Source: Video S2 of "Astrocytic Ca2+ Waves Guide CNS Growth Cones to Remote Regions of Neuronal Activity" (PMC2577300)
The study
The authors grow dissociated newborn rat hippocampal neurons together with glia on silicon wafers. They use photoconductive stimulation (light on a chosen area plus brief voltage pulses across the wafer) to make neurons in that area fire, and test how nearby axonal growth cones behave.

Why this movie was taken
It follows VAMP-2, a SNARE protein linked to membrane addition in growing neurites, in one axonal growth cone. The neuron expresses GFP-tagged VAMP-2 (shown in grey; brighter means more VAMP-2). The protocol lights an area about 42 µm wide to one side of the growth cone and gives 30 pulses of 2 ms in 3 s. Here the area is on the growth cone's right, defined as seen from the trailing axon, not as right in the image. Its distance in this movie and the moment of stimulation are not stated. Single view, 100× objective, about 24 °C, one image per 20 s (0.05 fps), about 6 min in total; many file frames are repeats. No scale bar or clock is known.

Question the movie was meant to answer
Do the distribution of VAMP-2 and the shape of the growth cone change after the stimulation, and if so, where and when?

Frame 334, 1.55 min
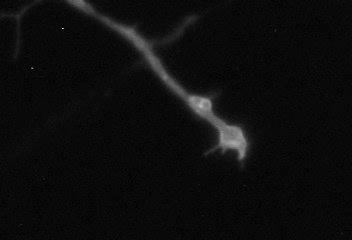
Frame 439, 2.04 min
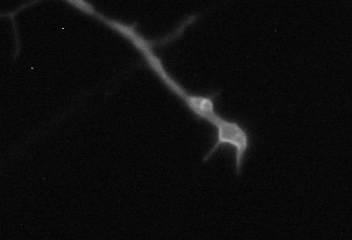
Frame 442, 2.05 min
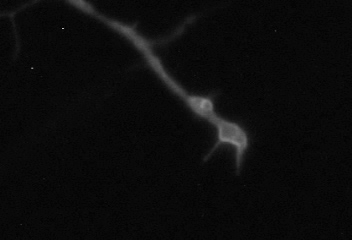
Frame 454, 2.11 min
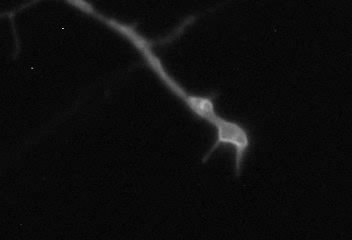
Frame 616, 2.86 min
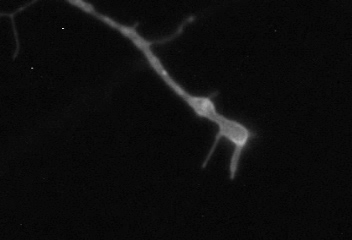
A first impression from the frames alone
A VAMP-2-rich rim forms on the stimulated-side margin, then concentrates at the base of the process that goes on to grow. Seen: from about 1.71 to 2.23 min the brightest VAMP-2 in the front is a thin line along the inward-curved margin facing the stimulated side. By 2.40 min the line along the right flank is gone, but a bright arc remains at the leading process's base. It stays there to about 3.1-3.3 min while that process thickens and lengthens, and fades as the process fills. The order is rim, then bright base, then elongation, so VAMP-2 leads the growth in time and sits at the base, not the tip. Established: VAMP-2 mediates vesicle fusion and has been tied to attraction on the near side of growth cones. Inference: a vesicle pool or fusion zone could form on the near side and be used by the winning process. Membrane seen edge-on, or a lifted fold, could give the same line.

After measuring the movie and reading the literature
Bright VAMP-2 rim on growth cone's stimulated side
In one growth cone (1 of 1) the membrane-fusion protein VAMP-2 brightens along the edge facing the stimulated area and stays bright longest at the root of a process that lengthens; the rim is the paper's own published result, and the movie cannot show whether it is extra protein or just the shape of the cell edge, or that it causes the growth.

What cannot be tested comes first. This is one growth cone with no membrane or volume marker, no z-stack and no unstimulated partner; no other movie shows VAMP-2. Cause and mechanism therefore stay open.

What is seen, in 1 of 1 cone: after retracting and rounding, the cone shows a bright VAMP-2 rim on its stimulated side. The right-flank peak relative to the centre rises from about 1.0 early on to 1.50 near frame 385 and falls to 1.13 by 553; the left reaches 1.21 and then falls below 1.0. Brightness lasts longest at the root of the process that lengthens, to about frame 700. Total light is steady and the cone is not saturated.

The proposed order, rim then base then growth, is only weakly supported. The base is already bright at frame 250 and peaks together with the rim, so it outlasts the rim rather than replacing it. The process re-extends and fills from frame 331 while the rim forms, stalls at 40-42 pixels at frames 478-562 with the base arc present, and only then grows to about 90 pixels. The longest growth does follow the arc, but a lead is not shown, and the early tip is out of focus.

Shape and focus are serious rivals. The rim appears after a refocus; at first the left edge is as bright as the right; and the later arc is the front of a ring around a rounded bulb. The paper says VAMP-2 is particularly associated with membrane, so a steep wall should look bright. Three results speak against focus alone: the rim changes within one focal setting, it does not follow edge sharpness, and the arc survives refocusing. The neighbouring swelling is a mixed control: it gains no stimulated-side outer rim, but a ring inside it sharpens in the same window. I put geometry or thickness at 55%, true recruitment at 35% and focus alone at 10%.

The main point is already published. Figure 3a appears to show this cone with an arrow on this rim; Figure 3b compares 20 stimulated with 21 unstimulated cones; the text reports condensation at the stimulated side within 1-2 minutes. After-images were chosen for greatest condensation, which biases that comparison. Near-side membrane insertion in attraction is cited as known in papers I opened. What remains is the longer persistence at the process root in one cone. Verdict: a real feature, largely published, with its causal reading untested.

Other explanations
1) True local recruitment of a VAMP-2 pool: about 35%. For: right exceeds left at 337-481; the swelling shows no matching outer rim; the paper's group data (20 stimulated, 21 unstimulated cones) show a stimulation-dependent change. Against: nothing is normalised to membrane or volume; the after-image was chosen where condensation was greatest, or at 3 min if none was seen, a selection bias.
2) Focus alone: about 10%. For: onset follows the refocus; a ring inside the neighbouring swelling also becomes crisp in the same window, maximum 132-153 at 235-289 rising to 176 at 379. Against: rim changes within one focus; arc survives refocus.
3) Base arc drives elongation (a subset of rival 1): about 8%. For: the longest growth phase follows the arc. Against: filling starts at 331 and extension stalls while the arc is present. One cone cannot test prediction of growth site.
4) Saturation, bleaching or splicing: excluded as the main cause.

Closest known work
Nearest, opened: PMC2577300 (the source): same cell, rim, side and link to filopodia extension. Left over: only the longer persistence of brightness at the process root, in 1 cone.
PMC3337222 (opened in passages): ENDOCYTIC hot-spots at filopodium bases and lateral margins in Xenopus growth cones; similar place, opposite traffic, FM dye. It cites Tojima et al. 2007 for asymmetric membrane insertion in attraction.
PMC6029812 (opened in passages): SNARE genes including VAMP2 in midline guidance; cites VAMP2 in L1 attraction; no subcellular rim in the passages read.
PMC4860833 (abstract only): VAMP2 expressed in hippocampal neurons; silencing VAMP4, Syntaxin6 or SNAP23 blocked axon outgrowth.
Tojima 2007 not opened; Ros 2015 (PMC6705414) not in the open collection.

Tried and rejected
Distance-band rim measure: noisy, replaced by polar sampling (then 12 and 20). Edge sharpness as sole cause: no correlation. Swelling as internal control: first crop missed it, repeated; mixed result (no stimulated-side outer rim, but an inner ring sharpens in the same focus window). Right-filopodium lengths clipped at the crop, unused. First tip tracker crashed.

